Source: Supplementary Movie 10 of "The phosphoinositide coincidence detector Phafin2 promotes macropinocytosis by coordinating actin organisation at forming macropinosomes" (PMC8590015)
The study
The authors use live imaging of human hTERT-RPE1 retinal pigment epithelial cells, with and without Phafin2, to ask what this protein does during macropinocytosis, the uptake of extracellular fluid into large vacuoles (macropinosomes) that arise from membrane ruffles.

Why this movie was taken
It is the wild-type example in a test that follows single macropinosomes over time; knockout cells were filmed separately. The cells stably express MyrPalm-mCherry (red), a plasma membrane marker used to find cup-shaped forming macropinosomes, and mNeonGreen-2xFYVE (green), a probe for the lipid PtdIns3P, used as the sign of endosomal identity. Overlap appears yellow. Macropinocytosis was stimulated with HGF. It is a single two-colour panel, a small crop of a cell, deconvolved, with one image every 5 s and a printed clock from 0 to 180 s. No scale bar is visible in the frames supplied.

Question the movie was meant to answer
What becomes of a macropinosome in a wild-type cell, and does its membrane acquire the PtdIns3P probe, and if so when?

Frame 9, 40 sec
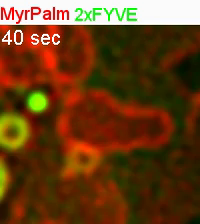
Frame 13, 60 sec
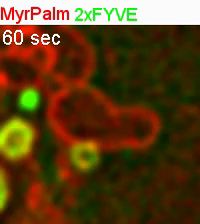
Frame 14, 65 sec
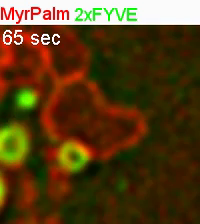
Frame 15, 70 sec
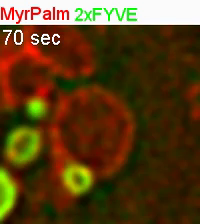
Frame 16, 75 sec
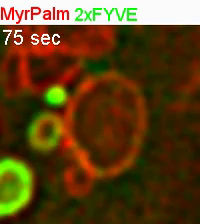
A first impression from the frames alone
The vacuole's membrane junction with a neighbour parts in the same 5 s as rounding, possibly a late scission. Seen: at 55-65 s the inner lobe meets a neighbouring MyrPalm-only profile through an angular junction, and at 65 s the lobe is drawn toward it. At 70 s a strip of cytoplasm separates them and the vacuole is round. Inference: the vacuole may have stayed connected to other surface-derived membrane until 65-70 s, so the real pinching-off could be here and not near 5 s. The apparent delay of about a minute before PtdIns3P would then be mostly time spent unsealed or tethered, and conversion would follow separation almost at once. Simple un-sticking of two touching vacuoles would look the same.

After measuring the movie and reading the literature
A young vacuole unsticks from a touching neighbour
In one filmed cell, a freshly swallowed fluid vacuole separates from a vacuole-like neighbour in the same five seconds in which it becomes round; this is most likely two closed vacuoles coming unstuck and not a late pinch-off, although this vacuole was never tested for being sealed.

The decisive test, whether this vacuole was sealed before 65 s, cannot be run: its movie has no fluid dye, no depth, no actin and no Phafin2. What follows concerns one vacuole and one parting.

A new macropinosome in a wild-type cell spends about a minute as a waisted, red-only vacuole, then turns round and gains PtdIns3P. The first reader noticed that its inner lobe joins a neighbouring red profile until 65 s and is separate at 70 s, and asked whether this is the real pinching-off.

The event is real. The lobe meets the neighbour at angular corners at 50-65 s. At 70 s a dark strip lies between two membranes, and solidity rises from 0.90 to 0.97. Green is near surround until 70 s and up all round the rim at 75 s. Section area grows over several frames, so some movement through focus is likely.

The picture does not look like an opening. At 50 s all three profiles across the contact resolve two membranes, and at 35 s a dark strip separates the two over most of their facing edges. At 65 s the wall is brighter than either free rim. Against this, it is not brighter at 60 s and not wider at 65 s, and a neck above or below the plane would be missed.

Other movies lean against late scission. In the pH-switching movie, the one vacuole measured stays unquenched from about the first acid pulse and later becomes strongly lobed while protected, so a misshapen vacuole need not be open. In Movie 1 one cluster of young vacuoles packs like foam, and in Movie 16 one pair of Phafin2-positive vacuoles shares a wall and parts. The tubule in Movie 12 looks different and ends in collapse. In the main movie red membranes still abut the vacuole while green climbs.

The source paper supplies the likely explanation: sealing around the time of the first Phafin2 burst in two assays, of 15 and 16 vesicles; contact without fusion; then squeezing through an actin gap, rounding and endosomal identity. Figure 5h shows this vacuole but skips the parting.

I judge unsticking of a sealed vacuole about 80% likely, late scission about 9% and a focus effect about 11%. The coincidence of parting, rounding and green within 5-10 s fits either of the first two, and cause is untested. The observation stands; the late-scission reading is not supported; the biology is essentially the paper's own.

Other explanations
Late scission from surface-connected membrane at 65-70 s (about 9%). For: 1 of 1 coincidence with rounding and green onset; an out-of-plane neck is possible; wall tests at 60-65 s are mixed; the paper notes rare receding cups that may still be connected or have reconnected. Against: two membranes at 50 s and no opening; a largely separate neighbour at 35 s (by eye); the one tubule case, in Movie 12, looks different; population assays show all 15 (pHuji) and 16 (GCaMP) vesicles sealed by about 25 s on the plotted axis, around the Phafin2 peak, with a first phase of about 40 s before endosomal markers. Their time zero is not aligned to this movie.
Separation needed for conversion: weakened, 1 vacuole. Red membranes remain against it at upper left, lower left and top at 75-125 s (outer red 114-158 in several sectors) while green rises. Whether these are the same kind of contact is unknown.
Focus or section change as the whole cause (about 11%): section area keeps growing from 55 to 85 s and neighbours change shape; but a dark strip flanked by two membranes persists at 75 s.
Fusion with the neighbour: not seen in the imaged plane; both outlines persist.

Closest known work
Nearest: PMC8590015 (source, opened). Same: cells, contact without fusion, sealing before the irregular stage, squeezing then rounding then PtdIns3P. Left as new: only the description of this one wall parting and its timing (n = 1).
PMC8355319 (opened at passages): lattice light-sheet study of ruffle sealing in macrophages, requiring PI3K; the passages read say nothing of neighbour contact or PtdIns3P onset.
PMC8236918 (opened at passages): CYRI-A appears as the vesicle loses plasma-membrane identity and before RAB5A; different marker and cells.
PMC8325962 (opened at passages): PtdIns3P macropinosomes and recycling tubules; later stage.
PMC8654373 (abstract only, in search): dense F-actin around early endosomes impedes fusion in CapZ-knockout cells; related principle.

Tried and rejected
A polar shortest-path outline followed only the inner lobe before 70 s and failed at 85 and 180 s; replaced by seeded watershed, whose outlines leak into touching rings or contacts at 50, 80 and 95 s, so shapes there are not used. The double-wall test gave mixed results: for it at 50 s (two peaks) and 65 s (intensity), not at 60 s (intensity) or 65 s (width). Sector values near yellow rings are contaminated and not used for onset. In Movie 13 segmentation merges a second touching vacuole from about 220 s, so shape after that is not used. Five searches on sealing and release found no report of this parting.

